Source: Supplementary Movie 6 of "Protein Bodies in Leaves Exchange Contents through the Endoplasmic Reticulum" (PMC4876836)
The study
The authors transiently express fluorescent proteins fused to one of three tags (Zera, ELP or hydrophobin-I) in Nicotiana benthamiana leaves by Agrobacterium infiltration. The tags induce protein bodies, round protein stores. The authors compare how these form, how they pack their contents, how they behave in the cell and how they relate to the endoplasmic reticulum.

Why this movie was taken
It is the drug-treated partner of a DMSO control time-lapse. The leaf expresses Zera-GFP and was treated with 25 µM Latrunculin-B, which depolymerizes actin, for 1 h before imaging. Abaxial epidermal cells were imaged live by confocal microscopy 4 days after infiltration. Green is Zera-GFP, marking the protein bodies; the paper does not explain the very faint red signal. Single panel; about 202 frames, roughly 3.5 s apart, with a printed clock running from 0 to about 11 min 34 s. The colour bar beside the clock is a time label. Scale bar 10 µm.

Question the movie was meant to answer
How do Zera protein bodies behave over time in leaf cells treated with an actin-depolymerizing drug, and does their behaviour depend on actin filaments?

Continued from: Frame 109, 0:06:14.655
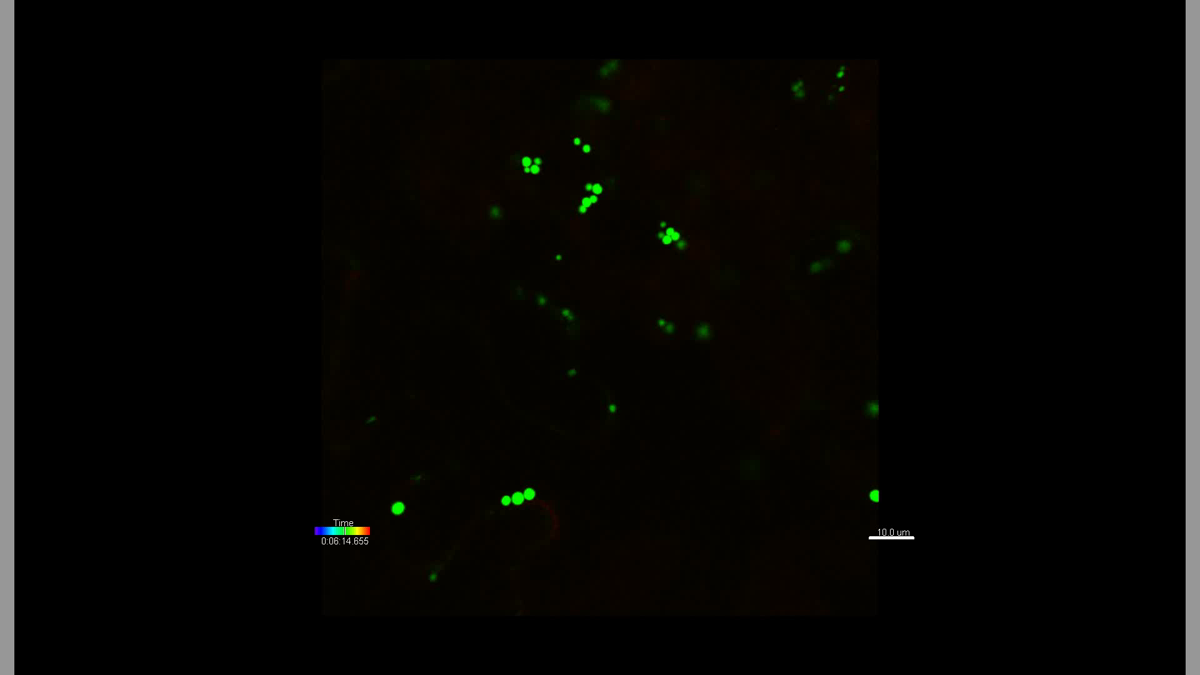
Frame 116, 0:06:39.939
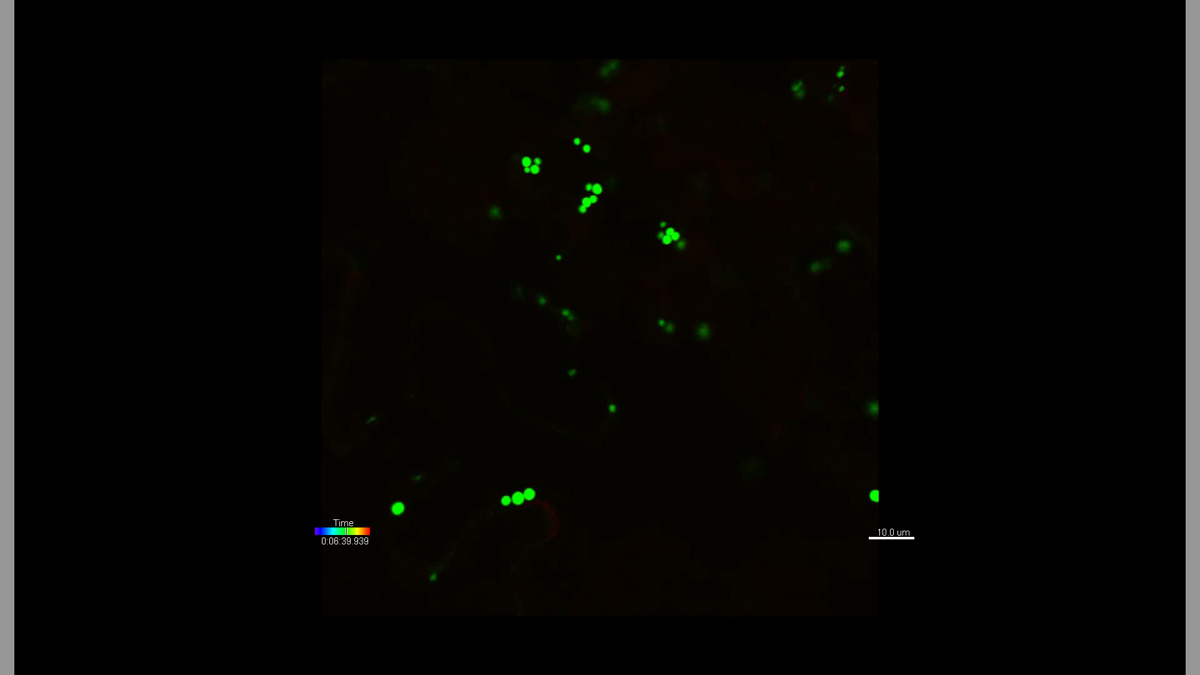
The Zera bodies stay arrested for another 25 s, with no hop, fusion, separation or change of depth through steps of about 3 to 9 s.

The cell outlines are briefly easier to trace, which helps place the bodies. The faint strand rising from the lone small body, the row of three and the unexplained arc now read as parts of one curved margin, with the row near its crest. The strand I described as ER or thin cytoplasm is therefore probably part of a pavement cell's lobed edge rather than a separate strand crossing the cell. The other lobed contour also extends further, with two small bodies on its curve. Bodies at such edges probably sit in the thin cytoplasm between vacuole and side wall, where confinement could help hold them once actin-based transport is lost.

The clearer outlines are within earlier flicker and follow the same course, so they do not show ER or cytoplasm rearranging.

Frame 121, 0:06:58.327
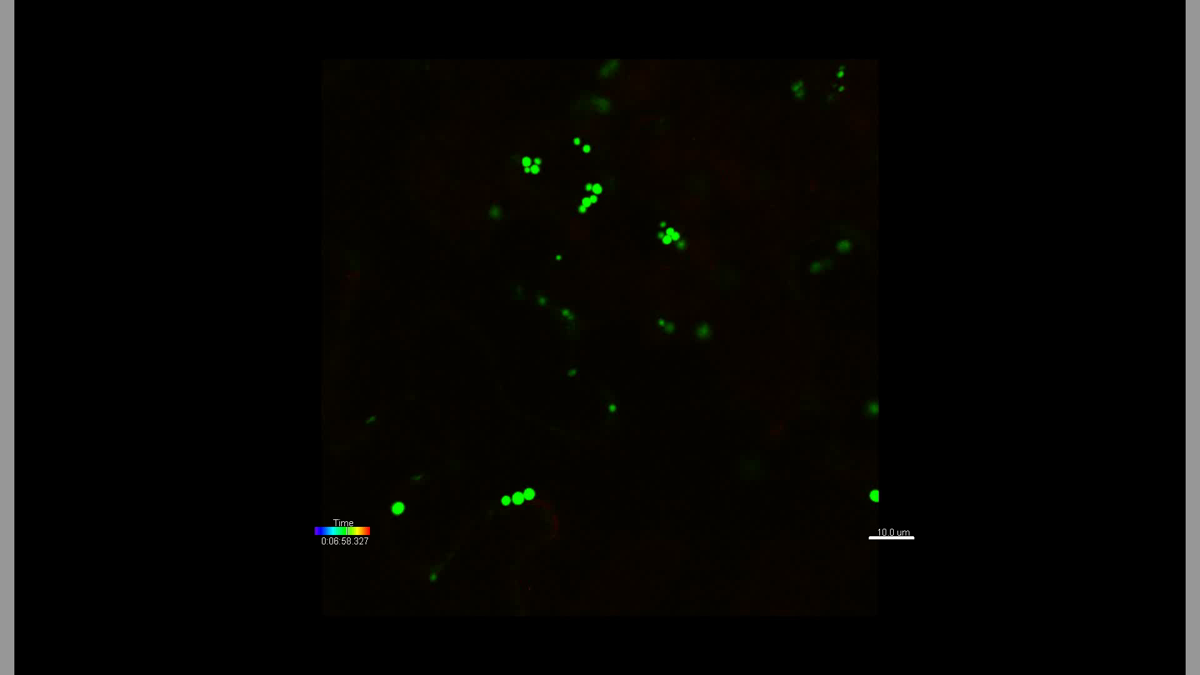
The Zera bodies did not visibly move in these 18 s; through steps of about 2 to 5 s, none hops, fuses, separates or changes depth. At nearly seven minutes, no body has joined or left a group, so the clusters were assembled before imaging began. They may have been gathered by streaming before the drug acted, or have formed side by side on neighbouring ER. The movie cannot tell which, but with transport arrested the cells now have little means of bringing bodies together or dispersing them.

The lobed contour and curved margin fade again, yet the small bodies lying on them keep their exact places. If the thin cytoplasm there were withdrawing or flowing away, those bodies would probably be displaced, so the fading is better read as flicker near background than as a change in the cell edge.

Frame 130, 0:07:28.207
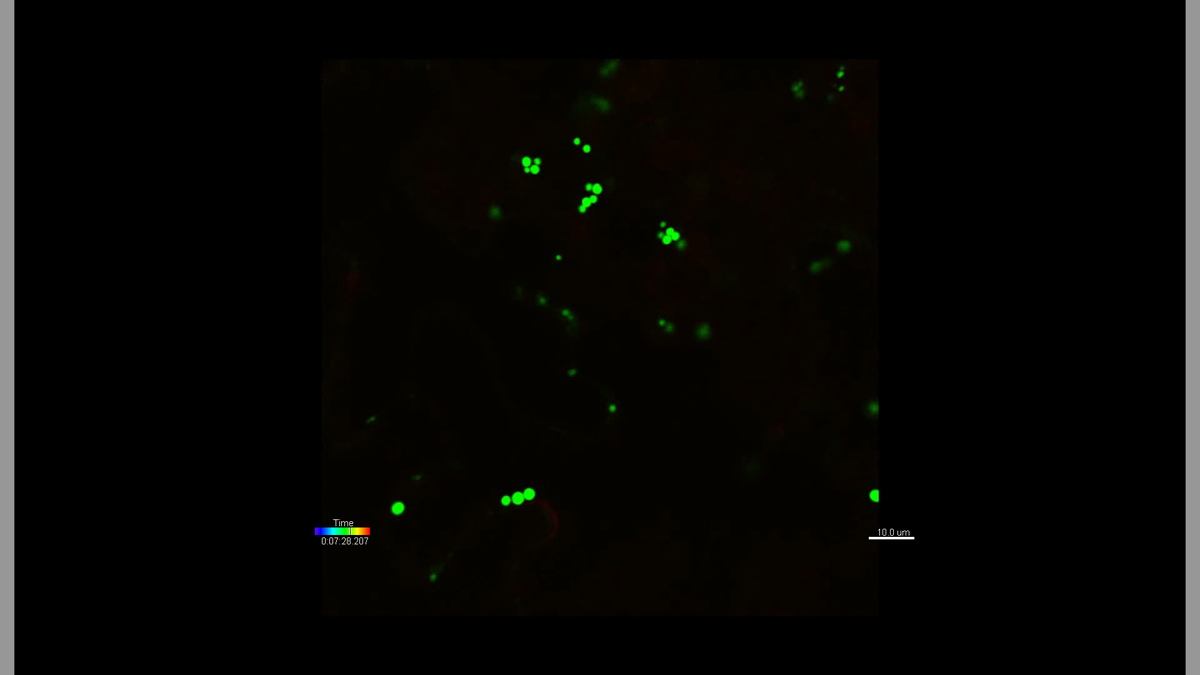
The Zera bodies stay arrested for another 30 s, with no hop, fusion, separation or change of depth through steps of about 2 to 7 s.

Two small elongated structures, along the faint margins near the large isolated body, add a check on rotation because round bodies would not show it. Both keep their tilt. A free particle about a micrometre across should turn by tens of degrees in 30 s, even at a hundred times the viscosity of water. If these are Zera bodies, or close pairs of them, their fixed orientation means they are held against turning as well as travel. Attachment to ER or a squeeze between vacuole and wall could do that, and actin loss alone would not. They could instead be short pieces of ER containing Zera-GFP, in which case that ER is not reshaping visibly.

The lobed contour and the unexplained arc are slightly clearer but keep their course, within earlier flicker.

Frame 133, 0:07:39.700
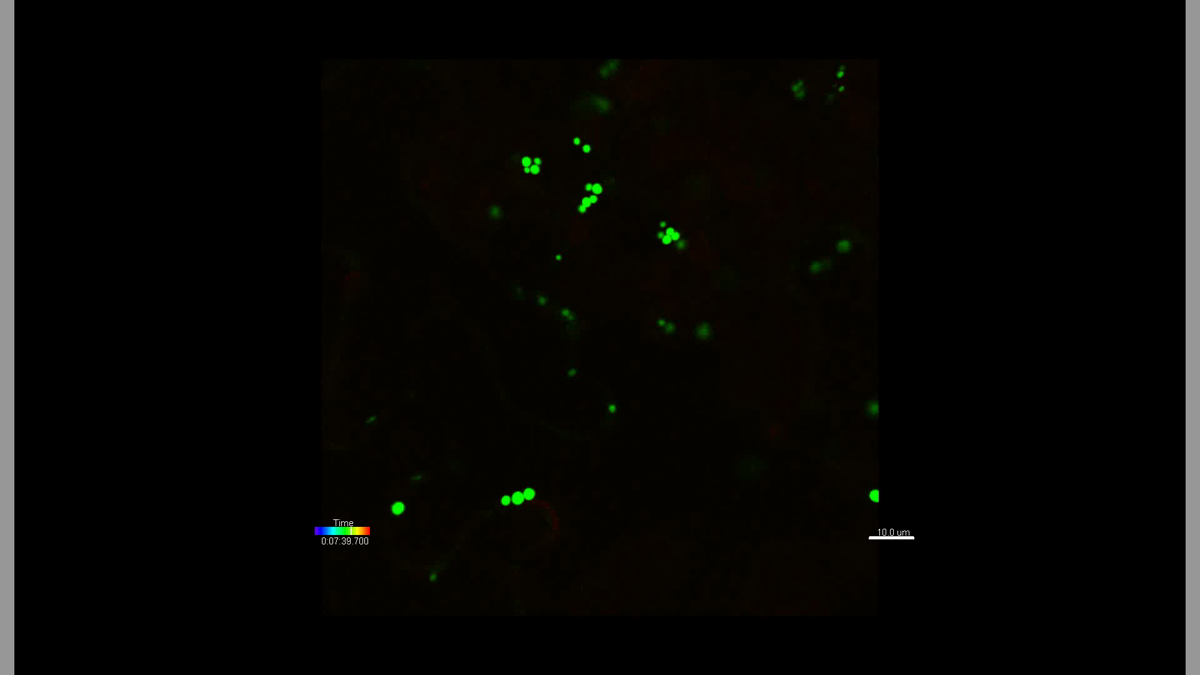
The Zera bodies did not visibly move in these 11 s. Through steps of about 2 to 5 s none hops, fuses, separates or changes depth, and the two small elongated structures keep their tilt, so the bodies still appear both unpowered and held.

The curved margin is traceable again from the lone small body up to the row of three, where it meets the unexplained arc. This supports the earlier reading that they are parts of one pavement-cell edge. The margin also seems to bend around the lone small body, which would place that body at the turn of a lobe, much like the small body at the bend of the other contour. Cytoplasm may be slightly thicker at such turns and lodge bodies there, but two examples are too few to show a preference. The clearer edges are within earlier flicker and do not show renewed flow or ER remodelling.

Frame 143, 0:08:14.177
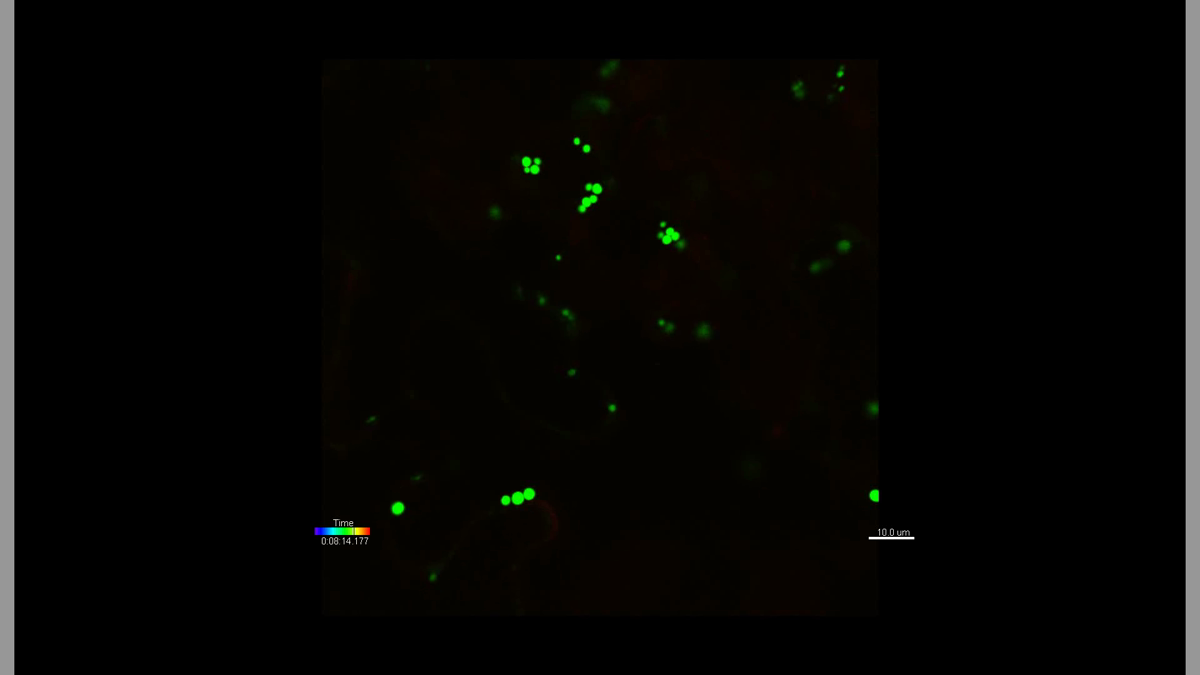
The Zera bodies stay arrested for another 34 s. Through steps of about 2 to 7 s none hops, fuses or separates, and the two small elongated structures keep their tilt. A few dim bodies go on brightening or fading slightly, as the slow focus shift predicts, without leaving the plane.

The lobed contour is easier to trace, within its earlier flicker, and shows how unevenly the bodies are spread. It curves round to the small body at its bend, and a string of small bodies continues from there, probably along the other side of the same lobe. The long faint stretch before the bend carries no visible body. Active streaming would be expected to keep redistributing bodies along such a margin. Here none enters the empty stretch and none leaves the string, so the uneven pattern is probably a snapshot of where the bodies were when transport stopped. Preferred attachment or formation sites could also produce it, and the movie cannot separate these.

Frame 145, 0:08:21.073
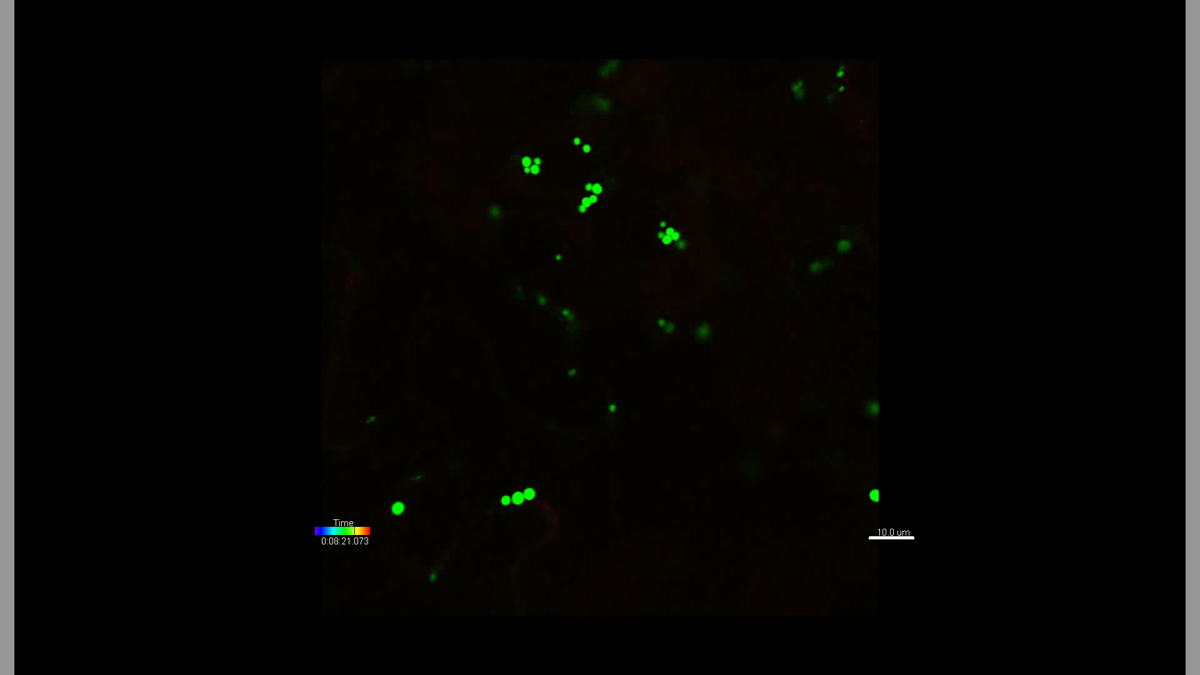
The Zera bodies did not visibly move in these 7 s. Through steps of about 2 and 5 s none hops, fuses or separates, and the two elongated structures keep their tilt, so transport remains arrested.

The lobed contour and the margin below the row of three fade again, but the dimmer bodies, which are not saturated, keep about the same brightness and blur. A sudden shift of focus or a general loss of Zera-GFP signal should have altered these bodies too. The background turns grainier across the whole field at the same moment, so the fading comes from image encoding rather than from cytoplasm or ER withdrawing from the cell edge. Seven seconds is too short to show the slow focus change seen over minutes.

The unexplained arc bends back and runs on away from the row of three. That course suits the wavy border of a pavement cell, which modestly supports the cell-edge reading, but its signal still does not distinguish wall from thin cytoplasm.

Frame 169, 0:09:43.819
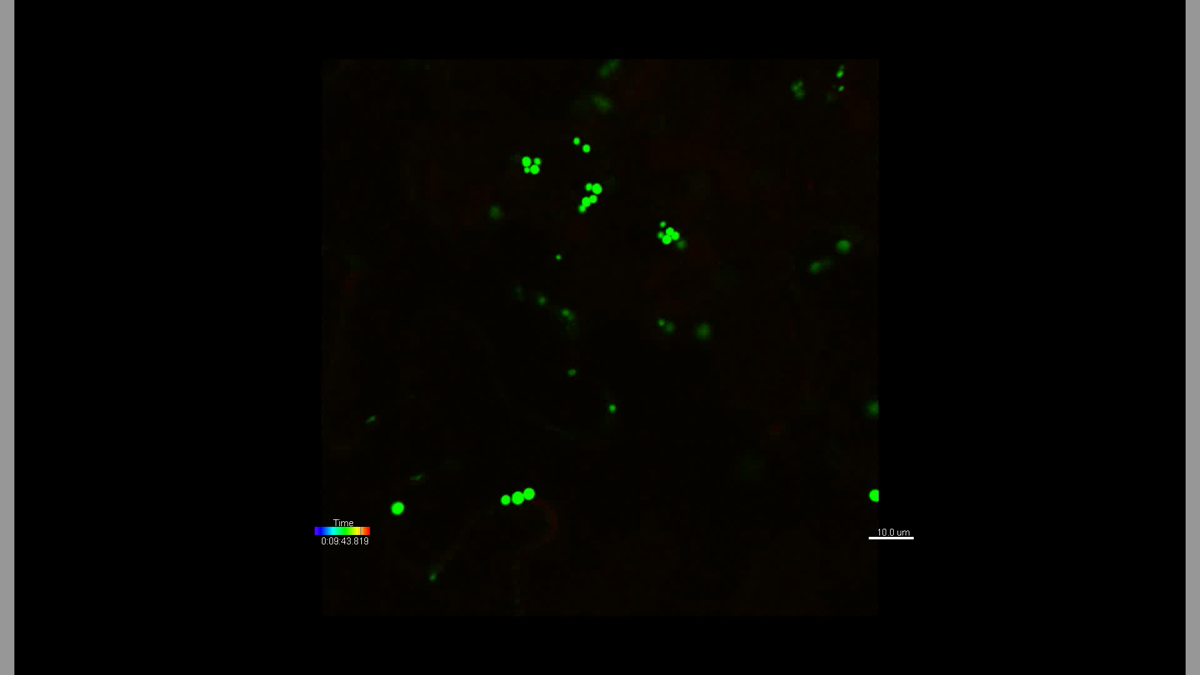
The Zera bodies stay arrested for another 83 s. None makes a net move, and none fuses or separates. In the DMSO partner, about three in ten tracked bodies shift more than 1 µm in a shorter time. Steps here are about 14 s, so a quick out-and-back hop could be missed, but any steady drift is below about 0.004 µm per second, tightening the earlier limit. Nearly ten minutes in, the cells show no recovery of transport, as expected if Latrunculin-B is still keeping actin tracks from being rebuilt.

Depth changes slightly: several dim bodies lose about a tenth of their signal during this interval while others gain as much, in the central cluster and among isolated bodies alike. Bodies lying on opposite sides of the focal plane would respond this way to one slow focus shift, so it need not mean that any body moved within its cell. The faint links between bodies of the string keep their course, fitting thin cytoplasm or ER along the other side of the lobe.

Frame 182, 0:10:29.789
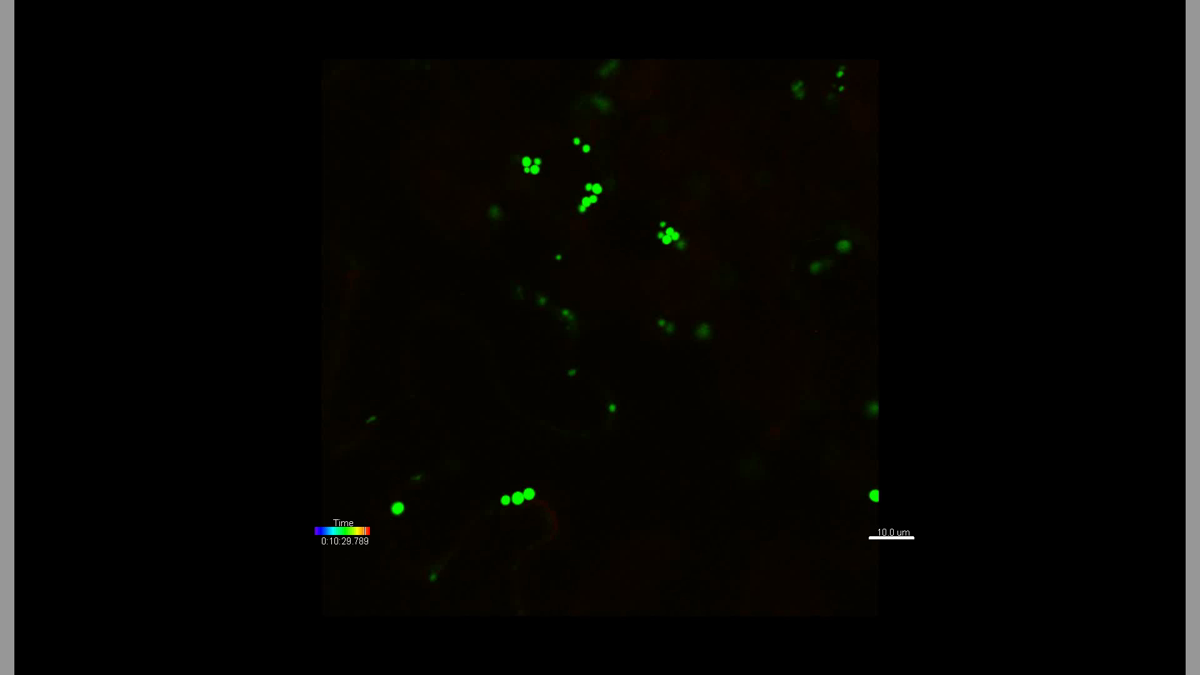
The Zera bodies stay arrested for another 46 s. Through steps of about 7 to 10 s none hops, fuses or separates, and the two elongated structures keep their tilt. Past ten minutes the cells still show no recovery of transport, consistent with continued lack of usable actin tracks under Latrunculin-B.

The cluster nearest the middle of the field shows that its bodies are stacked in three dimensions. A dim, soft body at one edge lies at another depth than its sharp neighbours, and both it and the members opposite hold about the same brightness through this interval. Since the start, though, that edge body has lost over 40% of its signal while a member across the cluster has more than doubled. A slow roll of the cluster could do this. Isolated bodies elsewhere have faded or brightened along the same gradual course, so a shift of focus shared by the whole field is the better explanation, and the cluster need not have turned.

The lobed contour and the unexplained arc fade slightly, within earlier flicker, so they give no sign of cytoplasm or ER rearranging.

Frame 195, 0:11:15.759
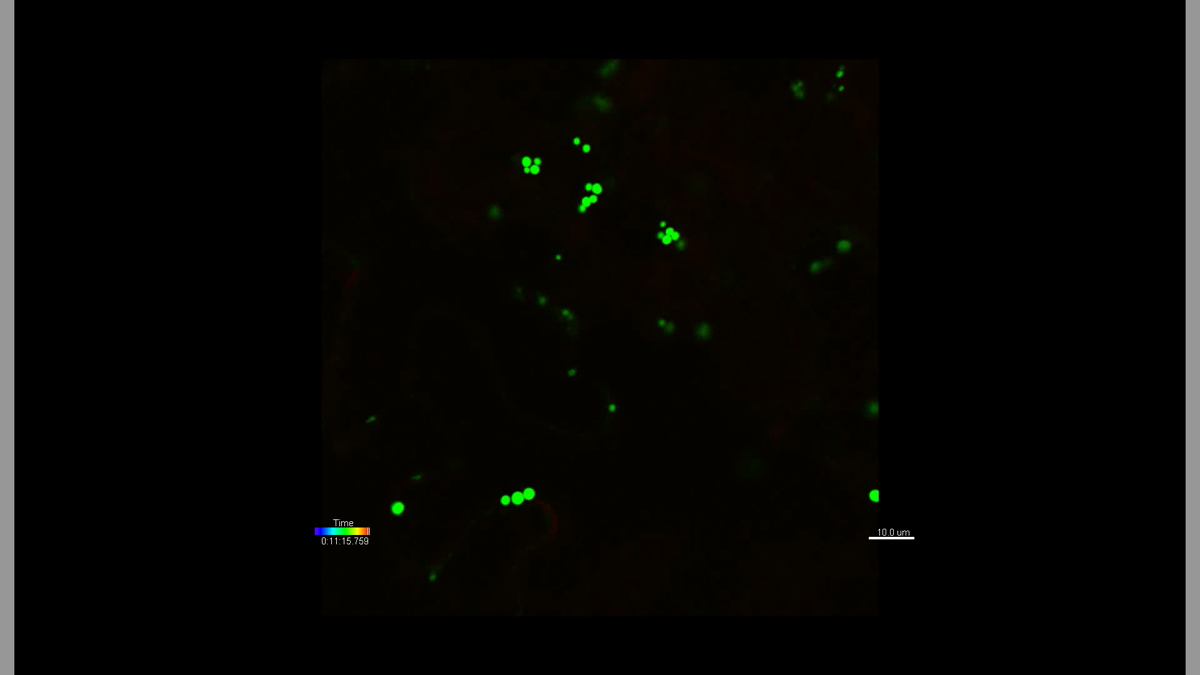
The Zera bodies stay arrested for another 46 s; through steps of about 7 to 11 s none hops, fuses or separates, and the elongated structures keep their tilt. Placed end to end with the earlier intervals, net shifts over 11 min are at most about 0.2 µm, so any steady drift is below 0.001 µm per second. That small remainder is mostly in one direction across the field, which suggests a slight slide of the leaf rather than transport of individual bodies.

The bodies also remain round, compact and separate more than 70 min after Latrunculin-B was added. If actin is largely lost, they do not need filaments to hold their shape over this time, as expected of cross-linked protein enclosed in membrane. Slow focus-like changes in brightness prevent a close test of whether they keep all their contents. Whether actin helps form them is untested, since they were made before treatment.

The unexplained signal forms a second faint streak along a margin far from the row of three. That favours a wall or cell-edge source over anything tied to the bodies. Its strength and that of the lobed contour vary only within flicker.

